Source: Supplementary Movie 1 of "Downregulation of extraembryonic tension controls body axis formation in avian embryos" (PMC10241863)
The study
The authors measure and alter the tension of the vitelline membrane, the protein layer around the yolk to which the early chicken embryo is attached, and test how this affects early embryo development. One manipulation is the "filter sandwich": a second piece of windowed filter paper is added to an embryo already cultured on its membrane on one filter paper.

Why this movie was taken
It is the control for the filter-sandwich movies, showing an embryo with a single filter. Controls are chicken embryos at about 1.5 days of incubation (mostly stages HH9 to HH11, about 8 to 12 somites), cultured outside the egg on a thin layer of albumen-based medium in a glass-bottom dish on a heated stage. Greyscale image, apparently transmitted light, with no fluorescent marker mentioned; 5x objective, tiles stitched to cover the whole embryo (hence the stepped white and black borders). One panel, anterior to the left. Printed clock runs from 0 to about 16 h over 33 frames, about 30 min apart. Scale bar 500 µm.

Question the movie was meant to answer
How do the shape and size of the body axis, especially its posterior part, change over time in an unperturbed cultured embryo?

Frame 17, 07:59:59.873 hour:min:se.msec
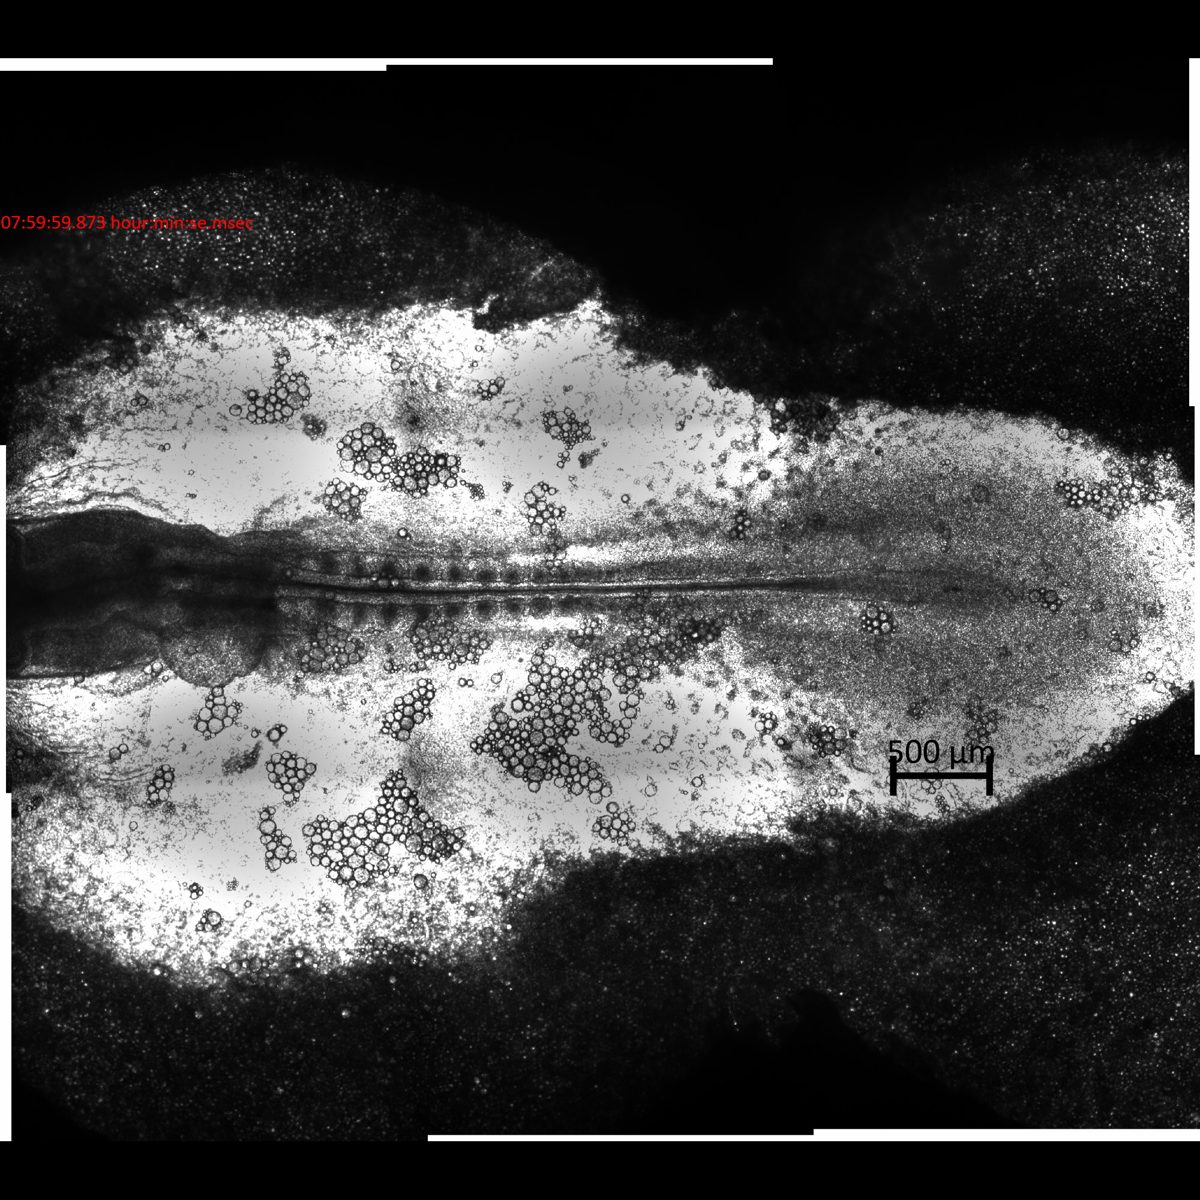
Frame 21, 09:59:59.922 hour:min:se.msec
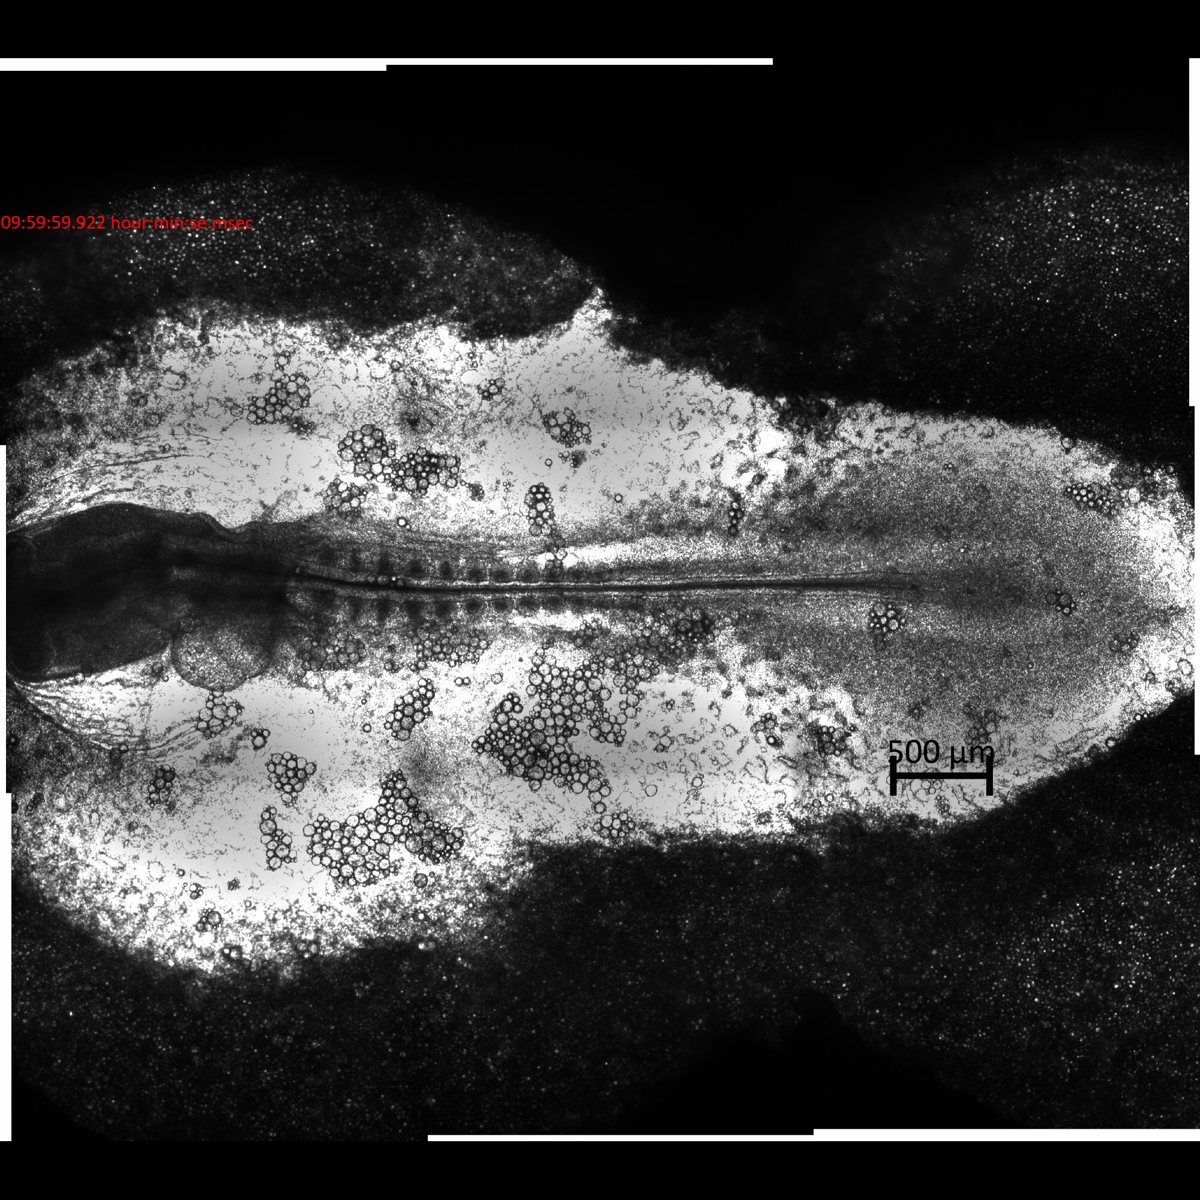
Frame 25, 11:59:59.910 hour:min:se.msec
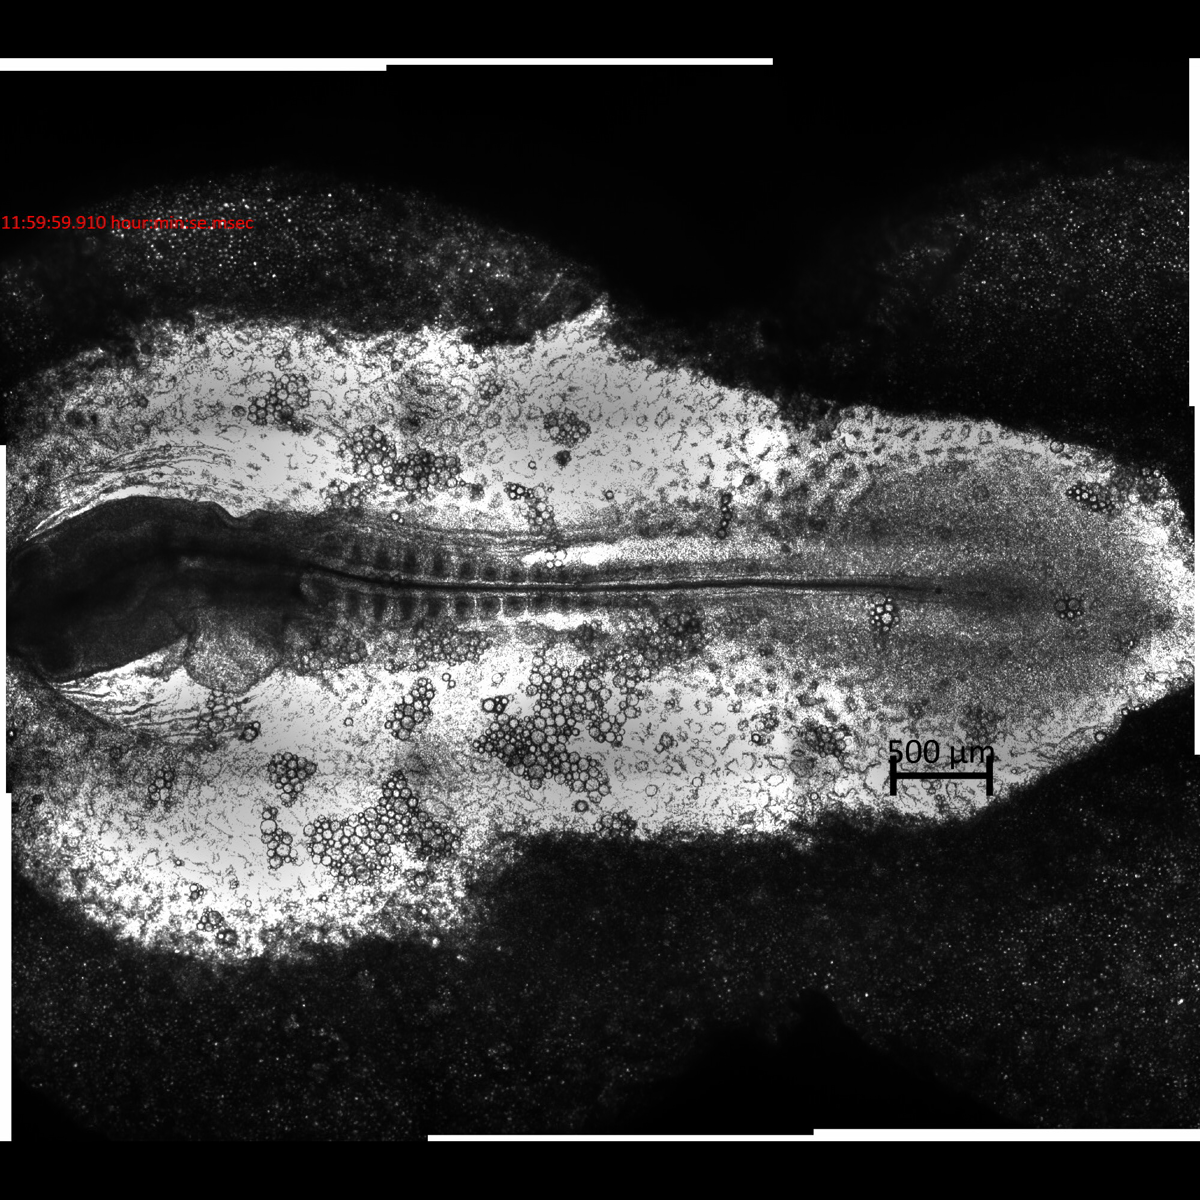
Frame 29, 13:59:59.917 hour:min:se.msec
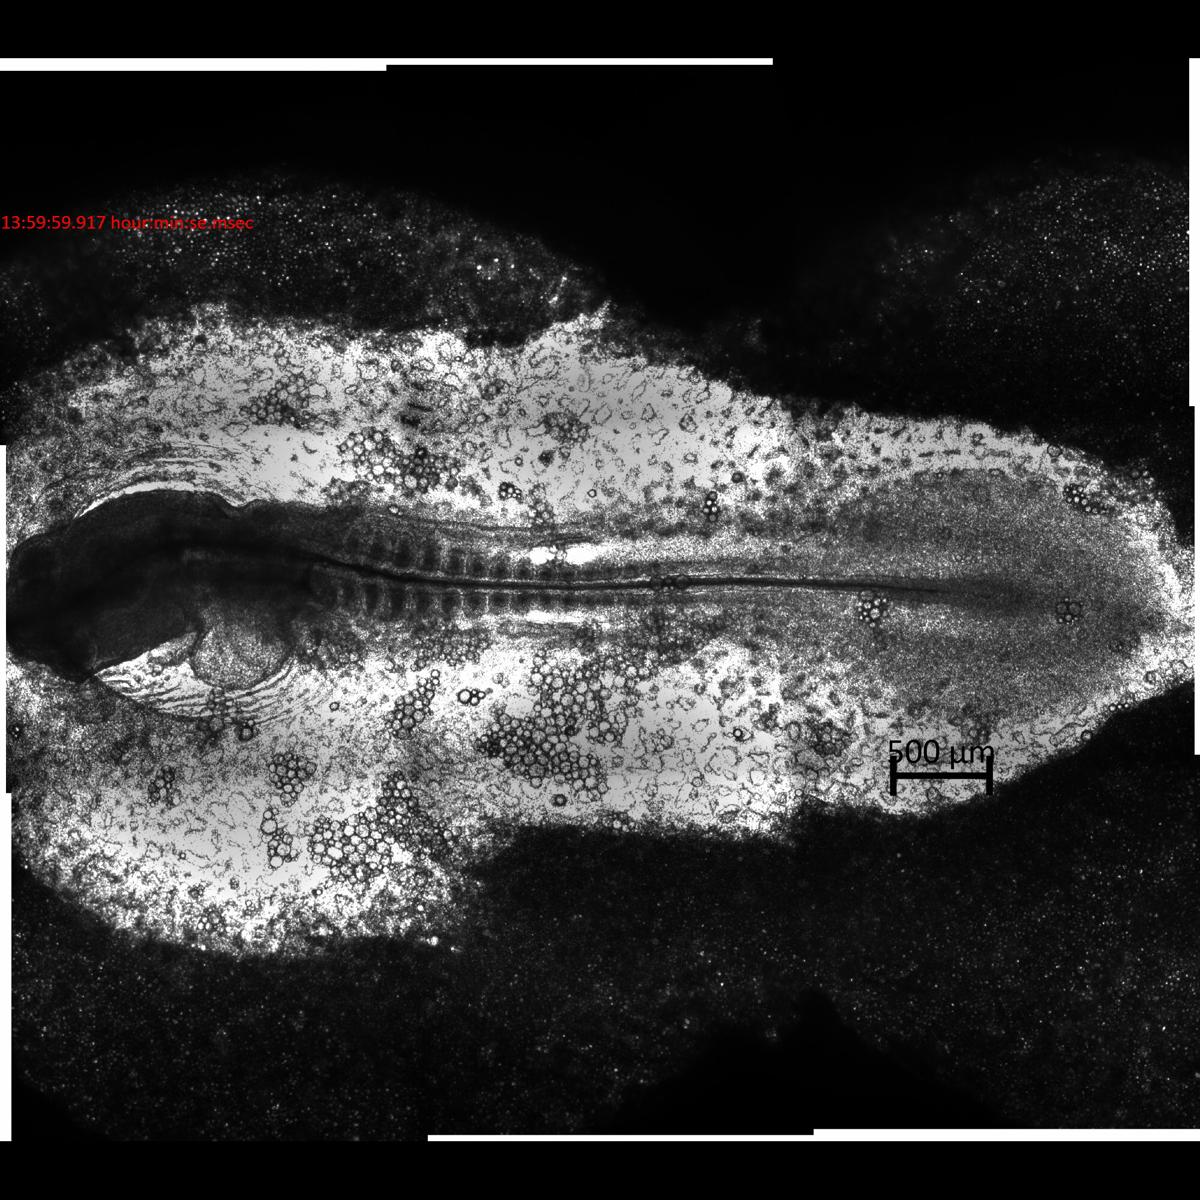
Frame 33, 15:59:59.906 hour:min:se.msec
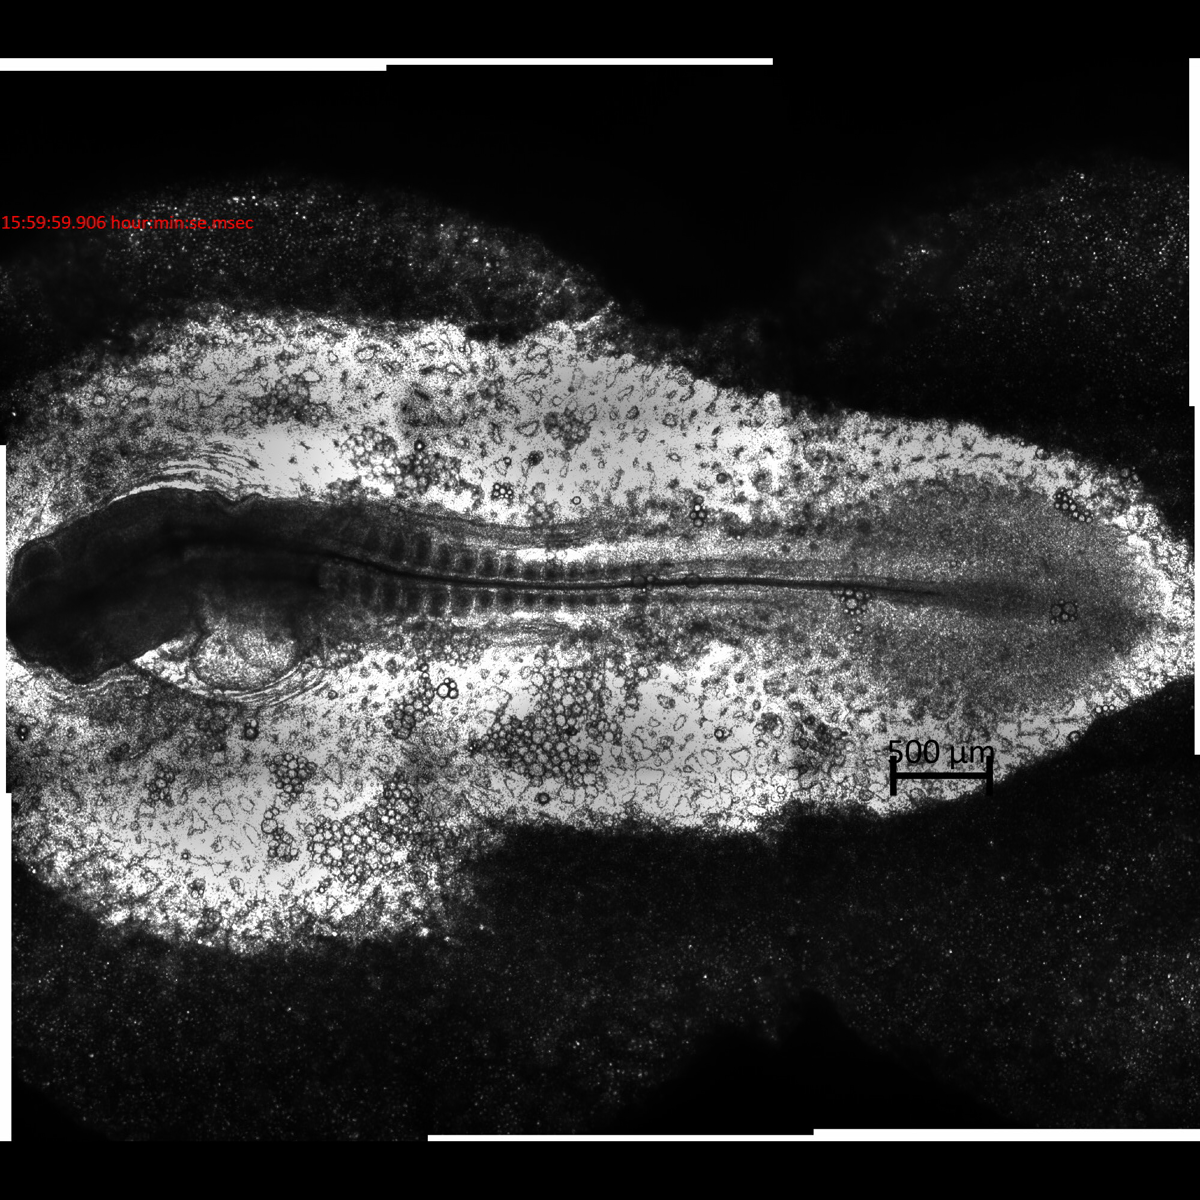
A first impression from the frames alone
Somites become short along the axis and tall across it while the rear of the same axis elongates. Seen in frames: early somites are roughly round blocks. By the last frames the front somites look like tightly packed bars elongated across the axis, and the notes measure the same six somites going from about 0.9 to 0.7 mm. The trunk thus shows shortening with apparent widening next to a posterior region that narrows and lengthens. Established knowledge: somites also change shape as they mature into sclerotome and dermomyotome. Inference: the bar shape could be true axial compression, maturation, or tilt as the body bends in depth. A strain pattern of opposite sign at trunk and tail in a control embryo should be known before tension effects are judged by total axis length.

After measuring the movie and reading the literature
Trunk somites shorten late in one control embryo
In one unperturbed cultured chick embryo, the blocks of tissue that will form backbone and muscle keep their spacing for about eight hours and then become about a fifth shorter along the body as seen from below, with a smaller and less certain widening across it.

The tests that would settle this, depth imaging of labelled somites and embryos fixed from the egg, cannot be run on these movies. What follows is projected length in one unperturbed cultured embryo.

Somites are the paired blocks beside the neural tube that later give vertebrae and muscle. I followed the same somites on both sides through the movie, measuring distance along the curved body axis. For eight hours they move forward together with no change in spacing: six somites span 152-158 px, about 0.77 mm. From frame 17 onward they close up to 118 px (0.59 mm), a loss of 23%; the opposite row loses 18%. All 11 tracked intervals shorten, with no clear front-to-back order. Width across the axis rises from about 20 to 27 px by frame 29, but at frame 33 one side is back at 21 px, so widening is the weaker half of the observation. Bubble clusters that do not move by a pixel exclude drift and rescaling.

The contrast with the rear is also weaker than first written. Two bubble clusters over the tail separate at the same time, but the distance from the last tracked somite to the nearer cluster does not grow after frame 25, and most rearward motion comes before the trunk shortens.

In the filter-sandwich embryo 15 of 16 intervals shorten, by about a quarter in total, but steadily from the start and under altered tension. The younger, later ruptured embryo shows no net shortening: spacing rises, then falls. An onset set by somite age would fit, but is untested.

Is it a tilted view? Fine detail of the front somites fades while that of later ones sharpens, so some sinking of the front is likely. As the sole cause, tilt would need about 40 degrees and nearly half a millimetre of depth, and the rearmost tracked intervals, in good focus, shorten too. I favour real in-plane shortening at about 60%. Maturation, squeezing by neighbouring tissue and a culture effect are not separated.

The source paper reports posterior narrowing and elongation; Fig. 3, the figure of this experiment, plots no somite dimensions, and elongation runs from somite 3 or 4 to the tail. Late trunk shortening would enter that number; how much it affected their 6-8 h values is unknown, since those embryos' stages are not matched here. The nearest paper opened, PMC7109633, treats somite shape under imposed strain. What is left as new is a time course in one embryo of a familiar kind of change, so I score it modestly.

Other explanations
1) Squeezing of the trunk between a nearly static front and the rear, about 0.25, overlapping with the main account. For: f17 to f33 the first tracked somite moves 12 px forward, the last 53 px. Against: the tail bubbles move rearward mainly before f17, when the trunk does not shorten, and hardly after. Untested: force. 2) Tilt or sinking of the front in depth with head bending, about 0.2 as main cause. For: the falling front sharpness above; upper-row contrast drops 0.37 to 0.29 by f33. Against: as the only cause it needs about 40 degrees and nearly 0.5 mm of depth over this stretch; somites stay resolvable; lower-row contrast is steady (0.37 to 0.39); the most posterior intervals, in good focus, shorten too (25 to 21 px). 3) Culture artefact such as drying or contraction, about 0.15. Not excluded: all movies are cultured embryos. Still bubbles show only that image scale is stable, not that tissue is healthy. 4) Drift, rescaling or tracking error, under 0.03 (two rows tracked separately).

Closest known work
Nearest opened: PMC7109633 (passages): stretched chick embryos, aspect ratios of control and stretched somites, and discussion of Stern and Bellairs' wide somites under axial compression. Same: somite shape follows axial strain. Differs: strain is imposed; no time course of spontaneous shortening in the passages read. PMC6107556 (part): excised somites over 3 h, volume grows and mid-stage somites change shape most. Same: shape change with maturation. Differs: isolated tissue, no axial length. PMC11025740 (passages): chick segmented-region length every 3 min, somite length inferred at formation. PMC11466625 and PMC10259510 (passages): posterior forces and elongation, imposed compression. PMC7612712 (abstract only): zebrafish presomitic compaction. Left as new: only the time course of spontaneous projected shortening in one control embryo.

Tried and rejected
Dropped on recheck: anterior-first order (not on upper row), conserved projected area (lower row fails at f33), unchanged somite contrast (upper row falls), and the claim that the blastoderm outline does not shrink (not measured). First midline trace jumped between structures and was discarded, replaced by a guided trace checked by overlay. Broken tracks were not used: lower 0, 4, 9; upper 0, 7, 8, 10, 11; upper 9 was also left out. Tail-end detection failed. In early Movie 2 frames somites move about half a pitch per frame, so identity rests on velocity-guided linking. Movie 2's clock starts at -4.5 h, in conflict with its legend, so I do not split it into before and after the filter. Searches found nothing closer.

